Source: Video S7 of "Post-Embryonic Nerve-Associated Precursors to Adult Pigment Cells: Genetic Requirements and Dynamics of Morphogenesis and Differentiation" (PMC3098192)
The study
The authors ask where the precursors of adult zebrafish melanophores (black pigment cells) reside after embryonic stages, and how they behave during the larval-to-adult change of pigment pattern. They use marker stains, dye labelling, mutants and time-lapse imaging.

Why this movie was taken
It is one of a set following individual cells in trunks cut from Tg(mitfa::GFP) larvae and kept in culture. GFP is driven by the promoter of mitfa, a master regulator of melanophore fate, and marks cells of the melanophore lineage, including unpigmented ones; it is shown here as bright on a grey image. Single panel, lateral view of the flank. A red label marks the horizontal myoseptum; the caption says arrows mark cells of interest. Genotype is not stated for this movie (probably wild-type). Epifluorescence microscopy at 28.5°C; the methods give one image every 20 or 30 min for 18–24 h, but which interval applies here is not stated. No clock or scale bar is visible in the frames supplied.

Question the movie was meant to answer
Where do mitfa::GFP+ cells appear in the flank during imaging, and how do their position, shape and brightness change?

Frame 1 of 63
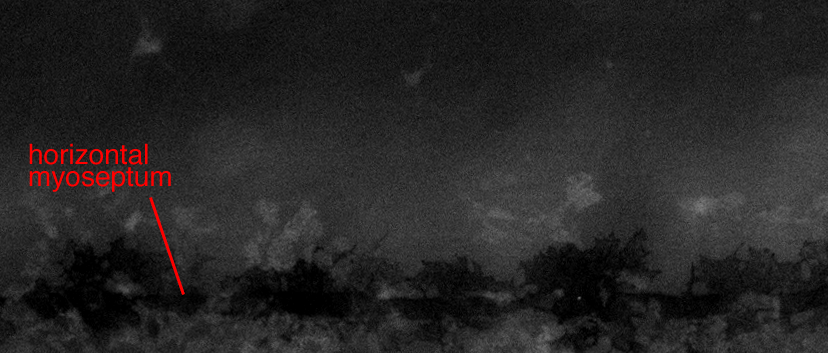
The flank of a larval zebrafish is about to replace its embryonic pigment pattern with the adult one, and the cells that matter are those of the neural-crest-derived melanophore lineage. In this lineage the transcription factor Mitfa commits cells to melanophore fate, usually before they make melanin, so the mitfa::GFP reporter can reveal unpigmented precursors as well. Work in zebrafish shows that many adult melanophores differentiate from such precursors rather than from surviving larval melanophores. The open question is where the precursors wait: within the skin, or deeper, for instance along nerves, from which they would have to travel.

At the start, differentiated melanophores line the horizontal myoseptum, their melanin showing as dark, branched silhouettes that also block any fluorescence beneath them. Reporter-positive cells are sparse across the dorsal flank: two faint, isolated cells lie well above the myoseptum, and one extends short processes, as a motile or exploring precursor might. Dim, broad patches just dorsal to the melanophores, and a mottled layer ventral to them, are harder to assign; they could be weakly expressing or out-of-focus lineage cells, or autofluorescence, probably from xanthophores. A single frame cannot show whether any cell is migrating or newly switching on mitfa.

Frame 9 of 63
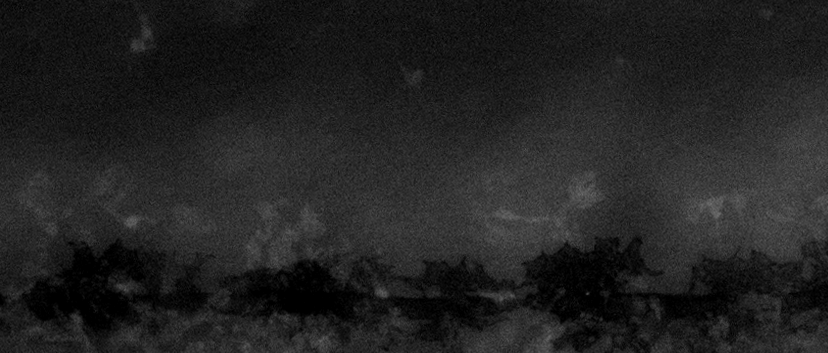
The isolated mitfa::GFP+ cells on the dorsal flank are remodelling their processes without travelling far. The first image is held on screen for seven frames, so only two imaging steps separate this frame from the start. The cell farthest above the myoseptum keeps its broad, angular form over the first step, then within one step becomes narrower, with a process pointing dorsally. Its fainter neighbour swings its extension to the opposite side between those two steps, yet its body stays nearly in place. This fits living precursors that extend and withdraw actin-based protrusions within a single imaging interval, probably sampling their surroundings, and it does not show directed migration. Neither cell brightens clearly, so there is no sign yet of rising mitfa expression.

Close to the melanophores, a thin, elongated GFP+ profile stands out more clearly and another bright patch changes outline; these could be lineage cells reshaping, although small focus shifts could contribute. The melanophores hold their positions, with only modest changes at their branched edges. No new GFP+ cell has convincingly appeared.

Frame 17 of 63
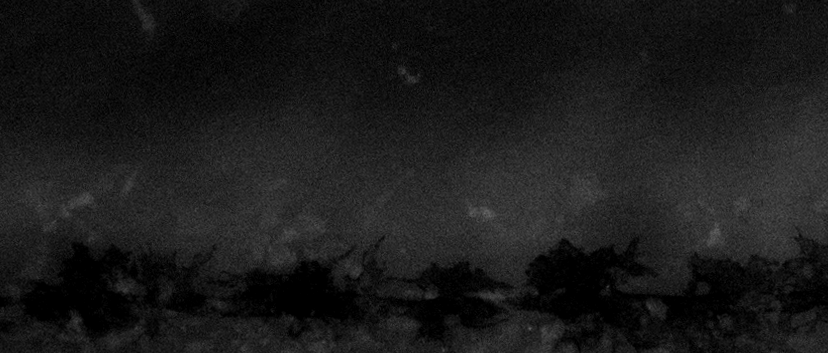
Several mitfa::GFP+ cells near the myoseptum are now clearly moving, which supports reading these bright profiles as motile lineage cells rather than static autofluorescence. One broad, angular cell lengthens its ventral process, narrows into a crescent, and gathers into a compact body about one cell length closer to the melanophores, suggesting leading-process extension, body translocation and rear retraction, as in mesenchymal migration. The thin cell noted earlier withdraws its long process and compacts near the opposite end, while another shifts along the myoseptum by more than a body length and slightly dorsally, so there is no shared heading.

A compact bright profile on the myoseptum itself fades, and a rounded patch then shows between melanophore arms just dorsal to it. This could be one cell working outward past the melanophore, or two changing depth.

The fainter isolated dorsal cell stretches dorsally, then collapses into a few bright beads with a detached speck, and these no longer move. That looks more like early fragmentation than process retraction. Melanophores stay anchored but some extend finger-like branches. No cell brightens steadily, so increased mitfa expression is not evident.

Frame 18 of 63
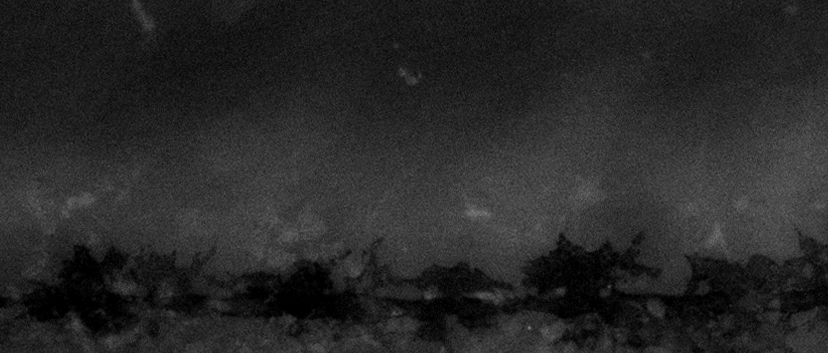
Over this single interval the mitfa::GFP+ cells mostly reshape in place. The compact cell that had moved toward the melanophores spreads into a broader triangle with almost no displacement, so its earlier translocation has paused, as motile mesenchymal cells often do between protrusive cycles. The formerly thin cell, farther along the myoseptum, settles into a flatter form where it is. The beaded dorsal cell keeps its clustered specks in exactly the same place. A living, exploring cell would be expected to change outline from one image to the next, as this one did earlier, so its stillness leans toward fragmentation.

One large melanophore pushes a sharper point dorsally while its main body stays anchored. The rounded patch between the dark branches persists at much the same strength relative to the flank, so it is a lasting profile that probably belongs to a lineage cell lying among the arms. The background brightens across the whole field too, so brighter cells here cannot be read as rising mitfa expression.

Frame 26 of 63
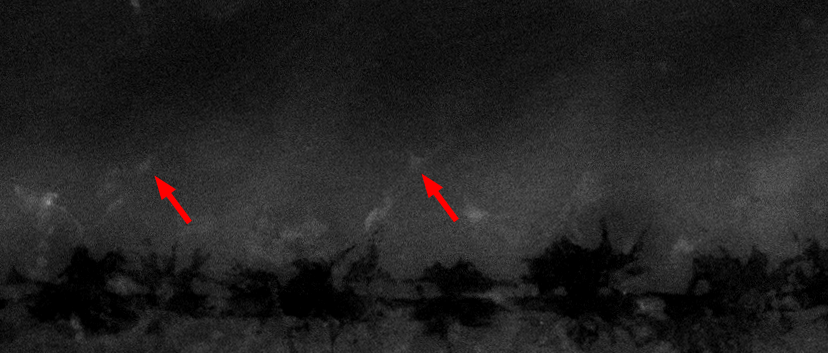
Faint new mitfa::GFP+ profiles appear in the flank between the melanophores and the dorsal cells, the two the arrows mark. Each could be an unpigmented precursor switching on the reporter, or one moving into focus from deeper tissue. Neither is clearly isolated: the first lies where a bright cell's long, thin process had just pointed dorsally, so it may be that process's remnant. That cell then withdraws the process, rounds up, shifts about a body length away along the myoseptum and sends out new processes.

The second lies dorsal to a cell emerging from between melanophore branches. The rounded patch among the arms vanishes just as an elongated body appears immediately dorsal to it, and that body then clears the melanophore and thickens. This suggests a lineage cell coming out of the myoseptal region.

The beaded dorsal cell briefly spreads, dims, shrinks to a point and disappears without leaving its place. Together with its earlier rounding into immobile specks, this most resembles death by fragmentation, as in another recording from this study captioned as mitfa::GFP+ cell death, although departure from focus cannot be excluded. Its dorsal neighbour recedes toward the edge of view. Melanophores stay anchored while their branches sharpen.

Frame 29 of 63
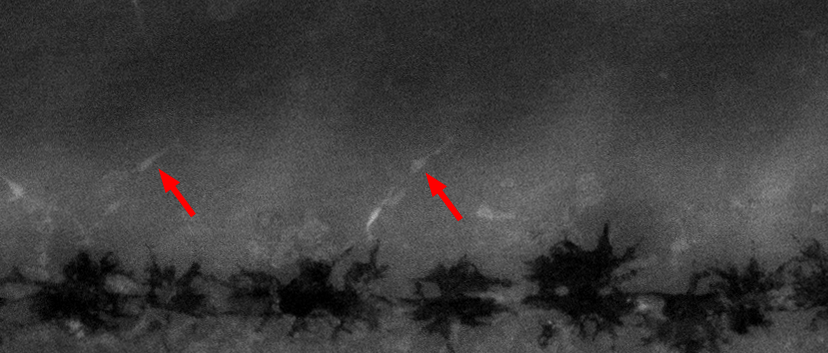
The two arrowed mitfa::GFP+ profiles now resolve into slender, spindle-shaped cells, each with a thin process pointing obliquely dorsally. Their bodies barely move, so extension outpaces travel. The persistent spindle at the first arrow makes a process remnant unlikely, especially as the neighbouring bright cell has moved away. That neighbour holds still at first, then shifts abruptly along a process it had already extended, leaving faint trailing strands.

At the second arrow, the ventral cell elongates until a nearly continuous GFP+ strand links it to the arrowed cell; later the strand thins and a gap reopens. This could be transient process contact or two cells on one track. The spindles' shared slant suggests guidance, perhaps by a nerve, vessel or myoseptum, none of which is labelled.

In the last image the whole field brightens and melanin withdraws from the outer arms of several melanophores at once, either by melanosome aggregation or through a change of focus. A focus change could also help the spindles stand out; reporter activation remains possible but unproven.

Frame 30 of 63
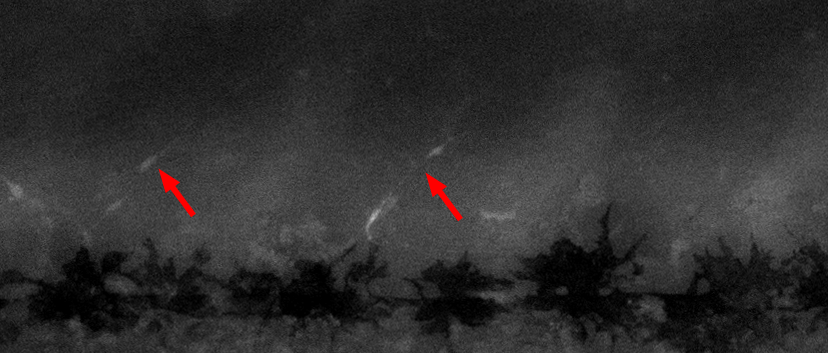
The second arrowed mitfa::GFP+ cell has begun to travel. Its body has advanced dorsally about one body length along the process it had already extended, with a faint strand now visible ahead of it. This matches extension followed by body translocation, now along the oblique track rather than toward the melanophores. The ventral cell on the same line stays put, so the gap between them widens, which favours two separate cells over one stretched cell. The first arrowed cell's body stays in place, its slender process still pointing dorsally, so the two cells are not moving in step.

At several melanophores at once, melanin refills the arms it had left one image earlier, restoring the outline of two images ago while the bodies stay anchored. That quick, shared reversal fits melanosomes redispersing into existing arms, or focus returning, and not growth of new arms.

The field dims overall, and neither arrowed cell brightens clearly, so rising mitfa expression remains unsupported.

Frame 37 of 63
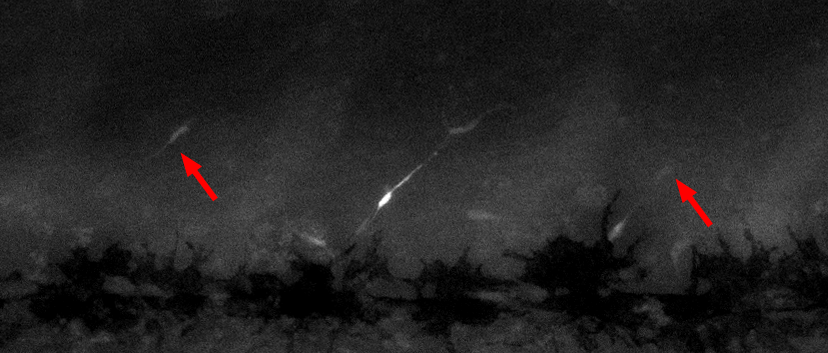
The cells on the oblique track now move in sequence, and several mitfa::GFP+ cells brighten clearly. The ventral cell first follows its neighbour dorsally by about one body length, then stops, gathering into a compact body with long processes at both ends. Its summed signal over the local background roughly doubles while the flank dims, so neither field brightness nor compaction alone explains it. Beside a melanophore branch farther along the flank, another cell grows from a barely visible spindle to one of the brightest cells without moving, its body slanting dorsally. Reporter accumulation is possible, but so is rising out of deeper tissue, and leaving the melanin's shade could contribute.

The dorsal cell pauses, advances again, then broadens and forks, as if exploring more than one direction. The strand between the two nearly closes again, consistent with contact or a shared path. The first arrowed cell, previously stationary, also moves dorsally, trailing a thin process.

A third arrow marks a very faint profile dorsal to the newly bright spindle. A further GFP+ cell brightens at the edge of another melanophore, while the bright cell at the border of the field passes out of view.

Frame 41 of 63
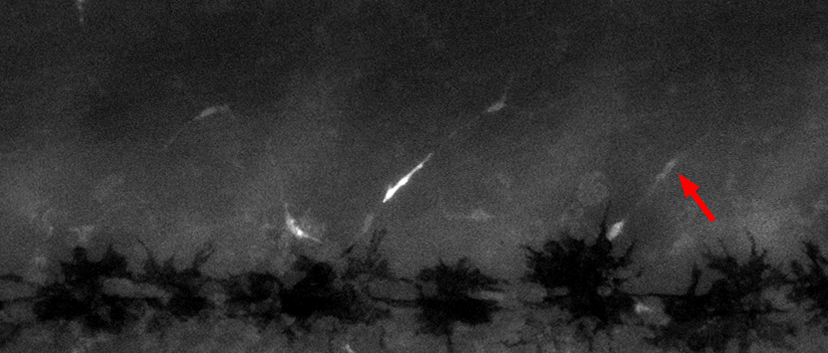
A third mitfa::GFP+ cell now resolves on the flank. The faint profile at the remaining arrow sharpens gradually into a spindle in nearly the same place, with a thin strand running ventrally toward the compact cell beside the melanophore. Gradual appearance with little travel fits reporter activation or rising from deeper tissue. The field also brightens, so neither is proven. Its slant matches the other two tracks at regular spacing, which strengthens the case for a guide repeated in each segment. Elsewhere in zebrafish, melanoblasts migrate along the peripheral nerves that innervate the skin (PMC4853480), so a nerve branch is a good candidate, though none is labelled here.

The leading cell on the middle track resolves its fork, advancing along the dorsal branch. Behind it, the brightest cell spreads forward while its rear stays put. It remains bright after elongating, so compaction alone is a weaker explanation. The first arrowed cell keeps moving dorsally, curving off its straight path and trailing a process.

Near the melanophores, another GFP+ cell casts out a long dorsal process, largely withdraws it, then bends and brightens beyond the background's rise, while its body shifts by most of a cell length.

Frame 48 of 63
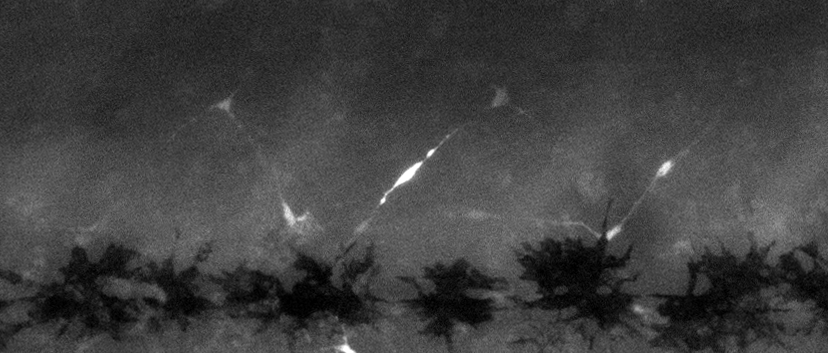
The third arrowed cell gives a strong case for rising mitfa reporter signal. It brightens stepwise from a faint spindle to a compact, bright body without travelling, while the cell ventral to it on the same track changes little, so a general field or focus change is a poor explanation. Its summed signal over the local background rises about two and a half times, more than drawing the same GFP into a smaller body would give. Local rising from depth could still contribute. The strand between them becomes continuous, and the ventral cell, itself stationary, grows a long process away from the track, along the dorsal edge of the melanophore.

Elsewhere migration gives way to exploration. The leading cell on the middle track advances briefly, then stops and spreads into a triangle with a new process; behind it, the brightest cell extends dorsally and becomes beaded with little net travel. The first arrowed cell halts at its most dorsal position and sends a process ventrally, nearly meeting one from the bent cell near the melanophores, perhaps through contact. These cross-links are not confined to the slanted tracks, so any guide is permissive. Another bright GFP+ cell comes into view ventral to the myoseptum, while melanophores stay anchored.

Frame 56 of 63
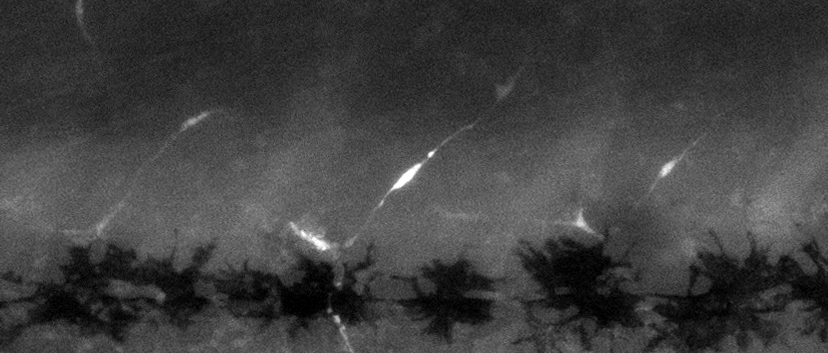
The mitfa::GFP+ cells are exchanging processes and contacts, and the slanted paths keep being reused. The first arrowed cell withdraws its link to the bent cell, lengthens the opposite process, and begins to move back ventrally along it. A faint cell beside a melanophore sharpens and reaches up the same line until a strand joins them, parallel to the other tracks. This supports a shared, unlabelled guide, though contact between cells could also align them.

The bent cell loses its dorsal process, spreads into a thin fan, then abruptly condenses into a bright streak closer to the melanophore; such fast brightening suggests compaction or focus more than new GFP. From the streak a fine process curves ventrally onto the melanophore, while the cell ventral to the myoseptum sends a beaded process dorsally across it, so the two approach each other. Melanin hides neither, so they probably run over its surface or between its arms.

On the third track, the ventral cell leaves the line and the strand breaks. The third arrowed cell stays in place and keeps most of the signal it had gained, dimming only slightly. Another slender GFP+ cell enters from the dorsal edge.

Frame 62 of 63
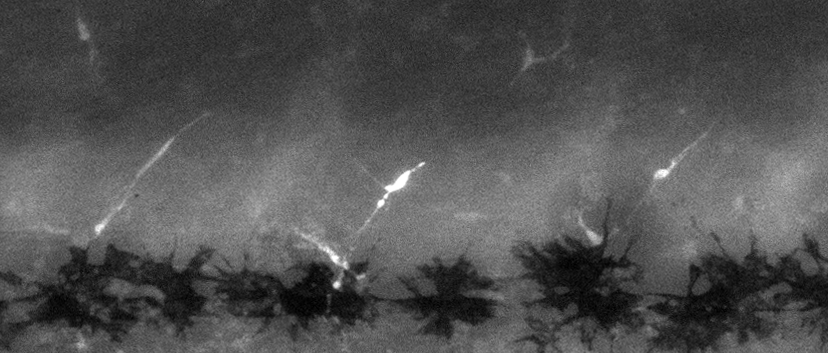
The mitfa::GFP+ cells use the slanted paths in both directions. On the middle track, the brightest cell withdraws its dorsal process and drifts slightly ventrally, while the leading cell, no longer joined to it, advances dorsally and forks. Links between neighbours are therefore transient. The bright cell sends out two ventral processes, which resolve into one beaded strand toward the bent cell, and a fine side process off the track. The bent cell slides its bright body ventrally onto the melanophore's edge, and the tip of its curved ventral process swells and brightens there. The process that had come from the ventral side thins, breaks into beads and nearly disappears, as does the cell it came from. Retraction past the edge of view is most likely, because the bright tip is continuous with the bent cell.

The first arrowed cell keeps moving ventrally, its body sliding and then lengthening along the strand toward its partner. Such a sustained return argues against a steady dorsal cue and suits a track that constrains the axis but not the direction.

The third arrowed cell holds its place with little change in signal. The dorsal-edge cell moves farther into view. Melanophores stay anchored, and no GFP+ cell visibly gains melanin.

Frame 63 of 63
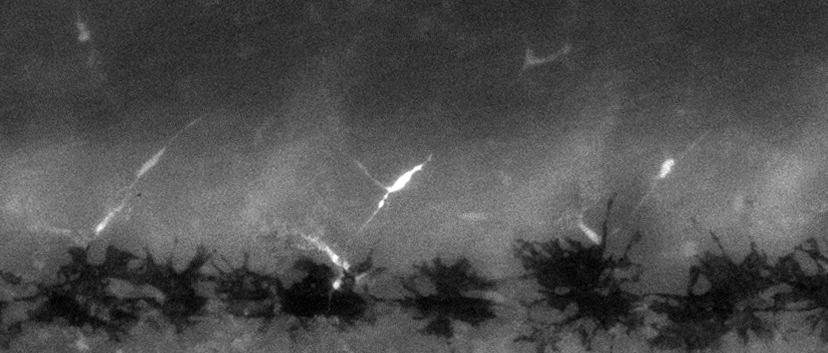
The mitfa::GFP+ cells are still remodelling as the movie ends, with no cell settling into a fixed position. The brightest cell shortens its ventral strand, reopening the gap to the bent cell, while its tapered body reaches slightly dorsally and its off-track side process becomes thicker and brighter. Strengthening one protrusion as another withdraws suggests cytoplasm and cytoskeleton being redistributed among competing arms. Its former leading cell loses most of its fork and keeps a simple bent shape. The first arrowed cell, stretched out in the previous image, pulls its rear forward and gathers into a shorter body still farther ventrally, so its return continues and has brought it back to about where it was first seen. It and its ventral partner read as two cells joined by a thin strand. The third arrowed cell stays compact and barely shifts.

Overall, GFP+ cells appeared first near the melanophores and along repeated slanted paths, then moved both ways along them. A nerve or vessel guide is plausible but unlabelled, and arrival from depth remains unseparated from new mitfa expression. No GFP+ cell visibly pigmented.

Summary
The flank contains mitfa::GFP+ cells, probably unpigmented melanophore precursors, dorsal to anchored, melanised melanophores. Mesenchymal-like migration, in which a process extends and the body follows, moves them through the tissue. The interval is unstated. The first image is held for seven frames, so the movie has 57 separate images; one per 20 min gives about 19 h and suits the stated 18–24 h, whereas 30 min would give 28 h. The hours below assume 20 min and count from frame 7.

Until about frame 18 (~4 h), two isolated dorsal cells mainly reshape while dim cells near the melanophores make short moves. One dorsal cell collapses into immobile beads from about frame 14 and is gone by frame 25 (~6 h), probably by dying. By frames 26–30 (~6–8 h), slender cells appear on oblique paths, one emerges from between melanophore arms, and one advances dorsally. Between frames 30 and 48 (~8–14 h), a third arrowed cell emerges, the first and second arrowed cells travel dorsally, and the cell trailing the second, with others near the melanophores, brightens strongly. From frame 48 to 63 (~14–19 h), cells exchange transient processes and the first arrowed cell travels back ventrally, while the middle track's leading cell continues dorsally. Melanophores change their branches but stay put, and no GFP+ cell visibly pigments.

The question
Partly answered. New mitfa::GFP+ cells appear just dorsal to the melanophores and along slanted paths between them and the dorsal flank (frames 20–41); others appear ventral to the myoseptum (from 42) and at the dorsal edge (from about 50). The middle-track cell comes out from between melanophore arms at the myoseptum (frames 15–26), much like a cell in a companion recording captioned as emerging from the vicinity of the horizontal myoseptum. Some cells move dorsally (30–48), but others pause or return, so there is no uniform heading. Shapes shift between spindles, forks, compact bodies and beaded strands. Summed signal over the local background more than doubles in the middle-track cell (30–37, more later), in the spindle beside the melanophore (33–38) and in the third arrowed cell (41–48), more than the field changes; elsewhere, compaction and focus confuse it. The movie cannot separate new mitfa expression from arrival out of deeper tissue, or locate the precursors' original niche.

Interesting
1. Three oblique paths are almost evenly spaced, within a few per cent, and rise at roughly 45–50° to the myoseptum (frames 48 and 63). Diffuse bands in the flank repeat at nearly the same spacing, which suggests one path per segment, but they stand more upright, so the paths do not simply follow them. Melanoblasts are known to migrate along peripheral nerves that innervate the skin (PMC4853480), and a blood-vessel-associated niche has been proposed for some adult pigment stem cells (PMC6392274). A nerve guide is moderately likely. Image nerve and vessel reporters with mitfa::GFP in depth, then ablate nerves.

2. The first arrowed cell travels dorsally (32–42), pauses, then returns along its path to about its starting place (53–63). The path may constrain the axis without setting direction, while neighbour contacts influence reversals. The return is well supported; contact control is a guess. Photoconvert single cells, image faster and ablate a partner.

3. The middle-track cell becomes very bright yet stays unpigmented and keeps remodelling (37–63); its brightest parts reach the display limit, so the rise is a minimum. Reporter activation may precede melanin synthesis by hours, or the cell may remain uncommitted: mitfa::GFP+ cells may also give iridophores (PMC3098193). Brightening is certain, its cause is not. Combine mitfa::GFP with a constitutive reporter and a melanin-synthesis marker such as dct, following cells longer.

